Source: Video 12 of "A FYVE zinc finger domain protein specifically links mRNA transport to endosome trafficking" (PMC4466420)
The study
The authors work with the corn smut fungus Ustilago maydis, whose cells can be switched from yeast-like to hyphal growth by changing the nitrogen source (laboratory strain AB33). They study Upa1, a protein with a predicted lipid-binding FYVE domain, using gene deletions, mutated versions, binding assays and live imaging.

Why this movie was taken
It is a two-colour recording of a living hypha carrying Upa1 tagged with green fluorescent protein (upper part) and Rab5a, a small G protein used as an early endosome marker, tagged with red mCherry (lower part). Both parts show the same hypha, recorded together with dual-view detection and rapidly alternating laser excitation. No gene deletion or drug treatment is stated. The matching figure shows a hyphal tip; which end is the tip is not labelled. Display is inverted greyscale, so dark means more fluorescence. 200 frames, 70 ms apart, about 14 s; the printed clock is in seconds. Scale bar 5 µm.

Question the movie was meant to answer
Where are the Upa1-Gfp and Rab5a-Cherry signals in the hypha, how do they behave over time, and how do the two compare?

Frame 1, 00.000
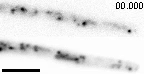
Early endosomes in *Ustilago maydis* hyphae carry Rab5a on their membrane and, in other work, shuttle over long distances along microtubules, driven toward plus ends by kinesin-3 and toward minus ends by dynein. They also carry mRNAs, the RNA-binding protein Rrm4 and ribosomes, so they distribute messages as well as membrane. Upa1 has a predicted FYVE domain, a fold that typically binds PI3P, the lipid enriched on early endosomes. The experiment asks whether Upa1 sits on Rab5a-positive endosomes and, more stringently, whether the two travel together, since shared movement is harder to explain by chance overlap in a crowded, narrow cell.

At the start, Upa1-Gfp is concentrated in discrete puncta above a weak cytoplasmic haze, as expected for a protein largely recruited to organelles. Several puncta have Rab5a-Cherry counterparts at corresponding positions, most clearly the isolated one near the rounded end, which is probably the hyphal tip. The match is not uniform: Rab5a labels a dense cluster midway along the hypha where Upa1 is patchier, and the Rab5a spots just behind the terminal one have little obvious Upa1. Endosomes may therefore carry different amounts of Upa1, although the two labels may also differ in brightness. A single frame cannot show which endosomes are moving.

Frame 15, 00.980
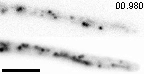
Upa1 and Rab5a leave the apical region together, probably on one endosome carried away from the tip by dynein. In other work, microtubules near the ends of these hyphae point their plus ends outward, whereas bundles nearer the middle are antipolar (PMC5476193), so direction hints at the motor mainly near the apex. The Upa1 punctum that began near the rounded end starts slowly, then runs steadily, covering nearly 4 µm in just under a second by the printed clock. A Rab5a spot keeps pace at matching positions, and such shared directed movement supports co-transport far better than the initial overlap did.

Farther back, Upa1 traffic already runs both ways. One punctum leaves the bright cluster rearward at about 5 µm/s just as another runs about 2.4 µm tipward into it at similar speed, and the two most likely slip past each other. The rearward one then meets a weaker tipward pair, which keeps going. Their Rab5a partners cannot be resolved in the dense pool. That pool rearranges into a streak along the hypha, either endosomes lined up on a track or a tubule. A nearly stationary Rab5a spot near the tip still lacks obvious Upa1, so perhaps motile endosomes carry more Upa1.

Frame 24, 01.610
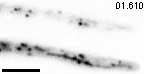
Upa1-carrying endosomes keep running both ways along the hypha, as expected if opposing motors share the traffic. The endosome that left the apex keeps its pace, about 4 µm/s, as it reaches the bright Upa1 cluster; a punctum emerges on the rear side on schedule, so it most likely passed through rather than docking, although the two could not be separated during overlap.

The Upa1 pair that was already running tipward continues for about another 3 µm into the cluster, with a Rab5a spot probably accompanying it through the dense pool. Near the rear, two Upa1 puncta converge, each with a Rab5a partner: the rearward one is the endosome that left the bright cluster earlier, and a stronger one comes tipward. Those partners sit slightly ahead in the direction of travel, consistent with a short delay between the alternating exposures. Co-transport thus appears to hold in both directions.

The two apical Rab5a spots barely move and still lack clear Upa1, again linking Upa1 to motile endosomes.

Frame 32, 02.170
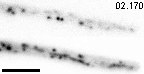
Motor-driven traffic carries Upa1 and Rab5a together both ways, but in different proportions on different endosomes. A strong Upa1 punctum runs about 3 µm tipward at roughly 5 µm/s, probably on kinesin-3, with only a faint Rab5a partner. Conversely, a prominent Rab5a spot leaves the dense pool rearward with barely visible Upa1, so the earlier idea that motile endosomes simply carry more Upa1 needs softening.

The brightest Upa1 signal also runs rearward, at similar speed, and resolves into two puncta about 0.5 µm apart, with Rab5a alongside. They may be two endosomes on one track or one elongated endosome; one of them is probably the endosome exported from the apex.

The strong tipward punctum is the one that was converging with a rearward endosome near the rear, and the two cross on opposite sides of the hypha. The rearward one then meets a second, slower tipward endosome: a punctum continues rearward on schedule and another stalls beside a persistent Rab5a cluster, so these too most likely passed. Faint Upa1 now marks the extreme apex near Rab5a, while a nearly stationary mid-hyphal Rab5a spot still shows little.

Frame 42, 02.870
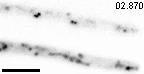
Endosomes moving in opposite directions appear to pass with little hindrance, as expected if their cargoes have separate tracks or room to slip by. The strong tipward Upa1 punctum meets the bright rearward Upa1 pair, briefly fuses with it into one compact spot, then emerges on schedule at about 5 µm/s, slowing only beside another Upa1 punctum. The pair continues rearward about 3 µm and then meets a weaker tipward Upa1 punctum coming from the rear. Its Rab5a partner keeps pace, again slightly ahead.

The Rab5a-rich spot also runs about 3 µm rearward with only a trace of Upa1, confirming unequal loading on motile endosomes. Near the rear, the endosome I called stalled had only paused: it now leaves rearward while the Rab5a cluster beside it stays.

Weak Upa1 puncta also run tipward toward the apex, and a strong Rab5a spot appears just ahead of the foremost one. This is probably one arriving, Rab5a-rich endosome, carried toward the region where microtubule plus ends are concentrated.

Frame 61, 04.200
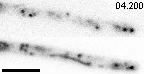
Endosomes that had merged part company, so they were separate, each free to run or pause. In the rearward group, which a weaker tipward endosome has just joined, a bright punctum continues out of view at nearly 5 µm/s while a weaker one parks; Rab5a splits the same way, strong evidence that both proteins sit on each endosome. In the tipward pair, one runs over 6 µm at about 5 µm/s to the apex, while its neighbour hesitates, backs up slightly, then follows at similar speed, perhaps as kinesin-3 wins over dynein. Their Rab5a partners are faint.

At the apex, the arriving Rab5a-rich endosome and its Upa1 run forward, stop, then drift back together. Their offset vanishes when they stop, supporting the exposure-delay explanation.

The Rab5a streak smooths into a thin, stationary line without matching Upa1, now favouring a tubule. The Rab5a-rich, Upa1-poor endosome passes one stationary Rab5a cluster and reaches the rearmost one. Upa1's apparent brightening at the apex partly reflects display rescaling.

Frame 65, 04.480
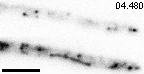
Motors keep early endosomes running both ways, and a pause again proves temporary. The Upa1 endosome that had parked in the rear leaves rearward at about 3 µm/s. It meets a tipward one at about 6 µm/s, and the two puncta blur together before separating. Each keeps its own side of the hypha, so they most likely passed on separate tracks rather than colliding and reversing. A Rab5a spot follows the rearward endosome into the cluster. Another emerges from the cluster slightly ahead of the tipward Upa1, as the exposure delay predicts.

Nearer the apex, a weaker Upa1 punctum runs about 1.5 µm tipward, with Rab5a keeping pace until it reaches the persistent Rab5a spot.

At the apex, the trailing bright Upa1 punctum probably overtakes its neighbour. Strong Upa1 now leads with weak Rab5a, while strong Rab5a lags with weak Upa1, supporting unequal loading, although the overlap leaves their identities uncertain. The Rab5a line stays put without matching Upa1.

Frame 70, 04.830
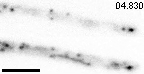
Each endosome keeps its own ratio of Upa1 to Rab5a, most clearly at the apex. The Upa1-rich, Rab5a-poor endosome waits near the tip and then retreats about 0.4 µm. Its Rab5a-rich, Upa1-poor neighbour backs up slightly and then edges tipward, and the two now overlap. Both labels follow these reversals, which resolves the pairing I left uncertain and strengthens the case for unequal loading. Fusion cannot be inferred from overlap alone.

Farther back, a strong and a weak Upa1 punctum run tipward on opposite sides of the hypha, each covering about 2 µm at 5–6 µm/s, which supports parallel tracks. Rab5a accompanies the strong one, slowing with it; the weak one's partner is obscured near the stationary Rab5a line.

Another Upa1 punctum runs about 2 µm past the persistent subapical Rab5a spot, which stays, so it had not docked there. In the rear, Upa1 continues outward at about 4.5 µm/s while another punctum enters tipward, but crowding prevents secure matching to Rab5a.

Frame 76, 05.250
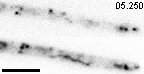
The apex acts as a turnaround zone where endosomes arrive, slip past each other and leave. The weaker Upa1 punctum that had been approaching merges with the apical pair, and one emerges on schedule about 0.3 s later nearest the tip, with faint Rab5a. It therefore most likely passed through. The bright Upa1 signal backs up about 0.7 µm and resolves into two puncta, arguing against fusion. One still aligns with the strong Rab5a spot and is itself bright, so I was too confident about which endosome was Upa1-poor.

In the rear, a rearward Upa1 punctum slips between two tipward ones, and all three keep moving at about 5 µm/s, suggesting at least three lanes across the hypha. Rab5a leads both tipward puncta, clearest on the isolated lower side.

Midway, the strong Upa1 punctum pauses beside weak Rab5a, while the weak one runs another 2.5 µm at about 6 µm/s. Motion and pausing thus seem regulated endosome by endosome.

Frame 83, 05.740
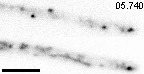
Dynein-driven export now carries one endosome out of the apical turnaround zone. The rearmost Upa1 punctum there runs about 2.2 µm rearward at roughly 4.6 µm/s, while a weak Rab5a spot keeps pace about 0.3 µm ahead. Its departure confirms that the apical cluster held separable endosomes. The two left behind approach each other: the Rab5a-rich one creeps about 0.4 µm tipward, the foremost backs up about 0.3 µm, and they end overlapping. Slow, opposed movements like these suggest the apex holds endosomes briefly before the next long run.

In the rear, the lower-lane tipward endosome covers about 2 µm, slowing toward 3 µm/s, with strong Upa1 and faint Rab5a. Its upper-lane neighbour has halted beside the persistent Rab5a cluster, so nearby endosomes are again controlled individually.

Midway, the strong Upa1 punctum stays parked. A weaker one approaches it rearward at about 3 µm/s and becomes indistinguishable from it, so docking, passing and loss of focus all remain possible. The stationary Rab5a line still lacks matching Upa1.

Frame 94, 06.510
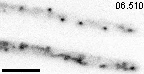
Dynein probably exports another endosome from the apical turnaround zone. The apical Upa1 pair stretches apart and one punctum runs rearward at about 5 µm/s, overtaking a faint, slower Upa1 spot. Rab5a accompanies it slightly ahead, while the endosome left behind stays Rab5a-rich, backs up slightly and then returns tipward.

The earlier exported endosome continues for about 3 µm, reaching nearly 5 µm/s before slowing. On the hypha's lower side, a strong Upa1 endosome covers nearly 4 µm tipward, passing the parked one about 1 µm to its side without pausing, again fitting separate tracks. Both carry Rab5a ahead of Upa1, on opposite sides because they travel in opposite directions, as the exposure delay predicts. Their Rab5a spots now overlie the long Rab5a line, so its new clumps probably mark passing endosomes rather than a changing tubule.

The weak punctum lost beside the parked endosome most likely passed it: one emerges on its rear side on schedule, running at about 5 µm/s before fading into the haze.

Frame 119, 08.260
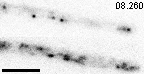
Early endosomes keep switching between runs and pauses. The long-parked midway endosome leaves rearward at over 5 µm/s, slows, and is lost beside another Upa1 punctum. The first exported endosome runs about 6 µm rearward, then parks.

A strong Upa1 endosome enters from the rear and runs about 8 µm tipward at over 5 µm/s, apparently meeting two rearward ones. In the second meeting, strong and weak puncta keep their brightness and direction, favouring passage over collision and reversal. Rab5a then leads each in its own direction. Ahead of them, a Rab5a spot runs tipward with only faint Upa1, again showing unequal loading.

At the apex, the Rab5a-rich endosome advances about 1 µm, pauses for roughly half a second, then turns back with its Upa1. The lower-lane Upa1 endosome probably slips past it into the tip. This is the clearest turnaround so far, perhaps dynein taking over after kinesin-3 reaches the microtubule ends.

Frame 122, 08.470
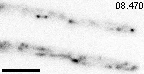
Kinesin-3 probably restarts a parked endosome while its neighbours keep running. The strong rear Upa1 punctum holds still at first, then moves about 0.5 µm tipward at nearly 4 µm/s. If it is the first exported endosome that parked, it has now reversed. A second Upa1 endosome heads rearward toward it at about 5 µm/s, closing their gap from 2.5 to 1 µm. Their Rab5a signals already form one elongated patch, as expected if each Rab5a spot leads its Upa1, but whether they pass is still open.

Farther tipward, an endosome runs about 1.1 µm at over 5 µm/s with a strong Rab5a spot ahead. Behind it the thin Rab5a line reappears, supporting passing endosomes as the source of its clumps.

At the apex, the bright Upa1 endosome advances 0.5 µm and stops. Meanwhile a weak Upa1 punctum and its leading Rab5a spot leave rearward at about 5 µm/s, so the turnaround has become another export run, probably by dynein.

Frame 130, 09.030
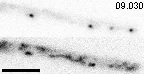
Two endosomes that had been closing on each other in the rear now overlap and move rearward together. The strong Upa1 punctum stops its tipward run and drifts slightly rearward. The weaker one closes in at over 3 µm/s, merges with it, and the single spot moves rearward at about 2.5 µm/s. Nothing emerges tipward, so the strong endosome has turned back, but the overlap leaves open whether the weaker one is passing it. A Rab5a patch condenses and leads the spot rearward. Tethering, fusion, or two endosomes on one track would all fit, and dynein presumably prevails.

The strong Upa1 endosome keeps running about 2.7 µm tipward at nearly 5 µm/s behind its bright Rab5a spot, leaving the Rab5a line in place without matching Upa1. The weak exported endosome comes rearward at similar speed, its Rab5a leading, until it meets the tipward one and can no longer be resolved.

Behind the apex, another Upa1 punctum retreats about 1 µm, then parks; its Rab5a now aligns, as expected without motion. The apical endosome barely moves.

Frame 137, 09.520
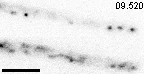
Early endosomes separate again and keep exchanging runs and pauses. The rear Upa1 spot stretches and splits: the strong punctum drifts rearward about 0.7 µm and nearly stops, while the weak one speeds up and pulls about 1.7 µm ahead. Rab5a splits the same way, ruling out lasting fusion. The weak endosome, which came from the tip side, most likely overtook the strong one while they overlapped.

The strong tipward endosome runs another 2.5 µm at about 5 µm/s, its Rab5a leading. From the meeting behind it, a faint Upa1 punctum emerges rearward with prominent Rab5a, so the exported endosome probably slipped past, again unequally loaded. At the end the two labels nearly coincide, suggesting it is slowing.

Behind the apex, the parked Upa1 endosome restarts tipward, covering about 1 µm, presumably on kinesin-3. It reversed after a brief pause, while the apical endosome stays nearly still.

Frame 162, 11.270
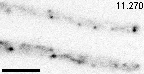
Motors now take early endosomes into and out of the apex. The strong tipward Upa1 endosome catches its slower neighbour there; after about half a second of overlap, one leaves rearward at about 4.5 µm/s with weak Rab5a just ahead, while another creeps forward until it lies side by side with the apical endosome. Which one was exported is uncertain, but the separation argues against lasting fusion.

The faint Upa1, Rab5a-rich endosome midway reverses: it runs about 2 µm tipward at nearly 4 µm/s, then drifts back about 1 µm over a second. Its earlier slowing thus preceded a turn, perhaps as motors competed.

In the rear, the weak Upa1 endosome leaves view and the parked strong one follows, reaching over 4 µm/s. Two tipward endosomes enter on opposite sides of the hypha; the lower, at over 5 µm/s, catches the slower upper one without either stopping. Rab5a leads each Upa1 punctum by about 0.3 µm, and the upper is mostly Rab5a-rich and Upa1-poor, again showing separate tracks and unequal loading. A third, with by far the strongest Rab5a and little Upa1, follows them in at the end.

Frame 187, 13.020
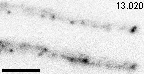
Kinesin-3 probably drives this interval's longest run: the strongly Rab5a-labelled endosome that had just entered from the rear covers nearly 10 µm tipward in 1.75 s, starting near 6 µm/s and slowing toward 5. Only weak Upa1 accompanies it, about 0.3–0.4 µm behind throughout, so this endosome keeps its unequal loading.

The two earlier tipward endosomes pull ahead and meet rearward traffic without stopping. The upper one now shows bright Upa1 with modest Rab5a, so my Upa1-poor label for it was too strong. The lower then halts for about 0.4 s with Upa1 and Rab5a aligned. From that spot a punctum drifts back and then runs rearward at nearly 5 µm/s, most likely passing the Rab5a-rich one. It is probably the same endosome, since the strong Rab5a turns back with it, although the upper one reaches the same place just before. A change of motor, or a hop onto an antiparallel microtubule, could turn an endosome like this well behind the apex.

Farther back, two rearward Upa1 endosomes merge briefly, then one leaves while the other stays with faint Rab5a. At the apex, the two Upa1 endosomes shift around each other but remain, aligned with weaker Rab5a.

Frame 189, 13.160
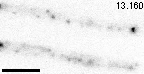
Opposing motors probably keep both directions of traffic running, and a new endosome arrives from the rear with strong Rab5a. Its Rab5a appears at the edge of view before any Upa1, as the exposure delay predicts for tipward motion; the Upa1 that follows is still cut off by the edge, so how much it carries cannot yet be judged.

The lower-lane rear endosome advances about 0.7 µm at 5 µm/s, Rab5a still leading by 0.3 µm. On the upper side, a Upa1 punctum becomes distinct beside the parked endosome, while its Rab5a partner moves about 0.6 µm tipward. The parked Upa1 stays put, and another moves rearward away from it at over 4 µm/s, so endosomes a micrometre or two apart remain independently controlled.

The Rab5a-rich endosome continues at about 5 µm/s but turns diffuse, probably leaving focus, with display rescaling adding to the dimming. The endosome that reversed near it is still moving rearward, now at just over 3 µm/s, supporting passage. The apical Upa1 pair now overlaps; fusion cannot be inferred.

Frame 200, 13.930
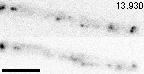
Early endosomes turn around well behind the apex, carrying both labels with them. The newly arrived endosome, now strong in both Rab5a and Upa1, runs nearly 2 µm tipward, then reverses and heads back at about 5 µm/s. A second enters, meets it and continues tipward at nearly 6 µm/s with Rab5a leading. Two endosomes rebounding would look similar, but the strong Rab5a signal stays with the rearward one, favouring passage. Midway, the endosome that had been running rearward turns tipward without an apparent pause, covers about 2 µm with Rab5a just ahead, then stops as that lead shrinks. Either a change of motor or a hop onto an antiparallel microtubule could turn them.

The apical Upa1 pair separates again, ruling out lasting fusion: one runs about 2.5 µm rearward at 4 µm/s with only weak Rab5a, while the other stays. Midway, a Upa1 punctum slips past the parked endosome, which later restarts tipward.

Over the whole movie, Upa1 and Rab5a repeatedly run, pause and reverse together, supporting Upa1 on motile early endosomes, though in unequal proportions; the Rab5a line without matching Upa1 remains unexplained.

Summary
Early endosomes in this hypha behave as independently controlled carriers. In other work, kinesin-3 moves them toward microtubule plus ends and dynein toward minus ends; plus ends face the tip near hyphal ends, but bundles nearer the middle are antipolar (PMC5476193). Motors and tracks are not labelled here, so those roles are inferred, most safely near the apex. Upa1 and Rab5a label discrete endosomes from the start, and Upa1 traffic runs both ways within the first second. By 0.98 s one endosome had left the rounded, probably apical, end carrying both. Runs of 2–10 µm, mostly at 4–6 µm/s by the printed clock, alternated with pauses and reversals. Single-colour Upa1 and Rab5a movies from the same study give about 1.8 µm/s, so this clock may run slow and the speeds may be overestimated twofold or more. Opposing endosomes usually slipped past each other (2.87, 5.25, 8.26 s), suggesting separate lanes. Puncta that merged often separated later, including the rear pair that joined at 9.03 s and split by 9.52 s, arguing against lasting fusion there. The apex held arriving endosomes briefly and released some rearward (5.74, 6.51, 11.27 s); other turnarounds occurred well behind it (11.27, 13.02 and 13.93 s). From about 1 s a thin Rab5a line stayed put midway, fading late, probably partly through bleaching.

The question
Upa1-Gfp and Rab5a-Cherry lie on many of the same motile endosomes throughout the visible hypha, and repeatedly run, pause and reverse together. The movie answers this clearly for isolated endosomes: the early export (0.98 s), the splitting group (4.20 s), the apical exports (5.74, 6.51 s) and the separating rear pair (9.52 s). Rab5a leads by about 0.3 µm in either direction and realigns at stops, matching a delay of about one frame between the two exposures. The answer is partial for overall colocalisation: proportions vary, crowded regions prevent pairing, and the Rab5a line lacks matching Upa1 (4.20, 5.74 s). Co-movement does not show how Upa1 binds or what it does.

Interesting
1. Endosomes carry different Upa1-to-Rab5a ratios (2.17, 8.26, 13.02 s). This could reflect PI3P content or maturation. I am fairly confident of the inequality, though focus and bleaching contribute, but not of its cause. Tracking single endosomes with simultaneous exposure and a PI3P probe, with the fluorophores swapped as a control, would test it.

2. The stationary Rab5a line has no matching Upa1 and persists while endosomes pass (4.20–9.52 s). It could be a tubular compartment poor in PI3P, or Rab5a on another membrane. I am confident it is there, but not what it is. Super-resolution or correlative electron microscopy with tubulin, vacuole and ER markers, plus bleaching recovery, would help.

3. Endosomes reverse at the apex (8.26 s) and well behind it (11.27, 13.02, 13.93 s). In other work, dynein loads mainly at microtubule plus ends but also subapically, and endosomes can turn by hopping between antiparallel microtubules (PMC4148197); either could act here. I am fairly confident of the isolated mid-hyphal turns at 11.27 and 13.93 s, less so of those in crossings, which can mimic reversals. Photoactivating single endosomes while imaging microtubule plus ends, dynein and kinesin-3 would test this.

